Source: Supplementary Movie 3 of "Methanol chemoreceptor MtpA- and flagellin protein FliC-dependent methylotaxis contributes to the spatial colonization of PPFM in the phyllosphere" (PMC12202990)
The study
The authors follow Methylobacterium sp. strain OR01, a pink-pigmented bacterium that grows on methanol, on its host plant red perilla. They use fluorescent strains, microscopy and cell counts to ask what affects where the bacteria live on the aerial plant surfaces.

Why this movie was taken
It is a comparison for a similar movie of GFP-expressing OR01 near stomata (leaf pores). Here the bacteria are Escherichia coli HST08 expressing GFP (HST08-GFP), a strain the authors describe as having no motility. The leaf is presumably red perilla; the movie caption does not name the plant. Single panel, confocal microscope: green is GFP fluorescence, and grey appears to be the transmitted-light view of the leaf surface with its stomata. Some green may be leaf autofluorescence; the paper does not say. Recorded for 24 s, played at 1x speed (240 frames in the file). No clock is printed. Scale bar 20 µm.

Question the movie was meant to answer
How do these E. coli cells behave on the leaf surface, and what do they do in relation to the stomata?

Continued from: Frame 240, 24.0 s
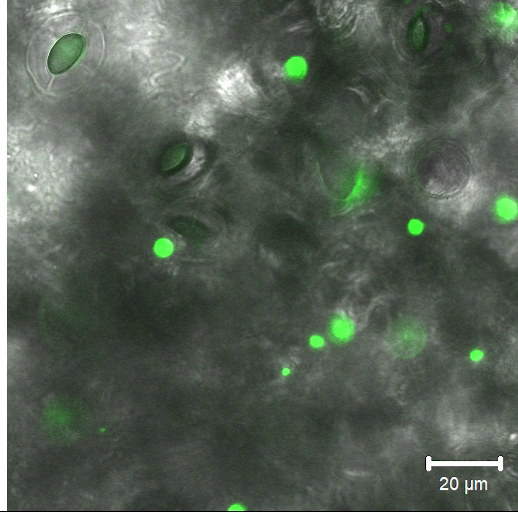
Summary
The leaf's stomata exchange CO2 and water vapour and release methanol, beside which GFP-labelled E. coli act as passive particles in a liquid film. Between 0 and 24 s, the tracked cells shift by about 3–27 µm, nearly all in the same broad direction, while the stomata stay fixed. The jitter left after removing each cell's average drift is about 0.45 µm per axis per second, which would spread cells only about 2 µm along each axis over the movie, so flow dominates for most of them. The cell below the round structure travels fastest, averaging about 1.2 µm per second; the upper cell between the stomata moves mostly before 10 s and then makes almost no net progress. No tracked cell steps more than about 2.3 µm in a second, far short of typical E. coli swimming. Thermal motion adds sideways steps, rod turning and probable depth changes. The upper-right cell becomes diffuse between 10 and 20 s, for example, while the dim upstream cell tightens by 20 s and spreads again by 24 s. The held images at 11.9, 15.0, 18.0, 21.0 and 24.0 s are not biological pauses.

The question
The movie answers the question partly. E. coli mostly drift past the epidermis with the liquid, without visible swimming, gathering at stomata or entry; comparing 0, 10.0, 20.1 and 24.0 s shows this best. The leftmost cell ends about 7 µm closer to its nearest stoma, still about 9 µm from the pore centre. Its path is steeper than that of the lower group mainly because it drifts downstream more slowly; its speed toward the pore side, about 0.2 µm per second, is matched or exceeded by cells far from any pore, so flow plus diffusion suffices. About eleven main cells, one refresh per second and 24 s cannot exclude weak attraction or later settlement. In the companion OR01 movie most cells instead hold their places within about 1 µm for 77 s, many on or beside guard cells, and no shared drift is visible. The two movies therefore differ in attachment and liquid flow as well as in strain, so comparing them cannot by itself show that motility causes the difference.

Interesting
First, a small faint signal beside the upper-right stoma stays within about 0.3 µm from 0 to 24 s, with a still dimmer one nearby. It brightens slightly, but so does the glow of the stomata, so this is not a sign of arrival. It could be an attached bacterium or plant autofluorescence; my confidence in attachment is low. Uninoculated leaves, spectral imaging and gentle washing would test this.

Second, the upper cell between the stomata shows less than 1 µm net displacement between 10 and 24 s, although it steps about 0.8 µm each second. A free random walk would end this close roughly one time in ten, so loose tethering or trapping is possible but so is chance in slow liquid; confidence is low to moderate. Longer, faster tracking with z-stacks would show whether its motion is confined.

Third, net transport differs about eightfold between cells. Leaf relief and distance from surfaces probably create uneven flow, which could deliver non-motile bacteria to some sites and bypass others. Confidence is high for uneven transport, moderate for this cause. Fluorescent beads, depth-resolved tracking and sealed versus unsealed mounts would separate flow from bacterial properties.

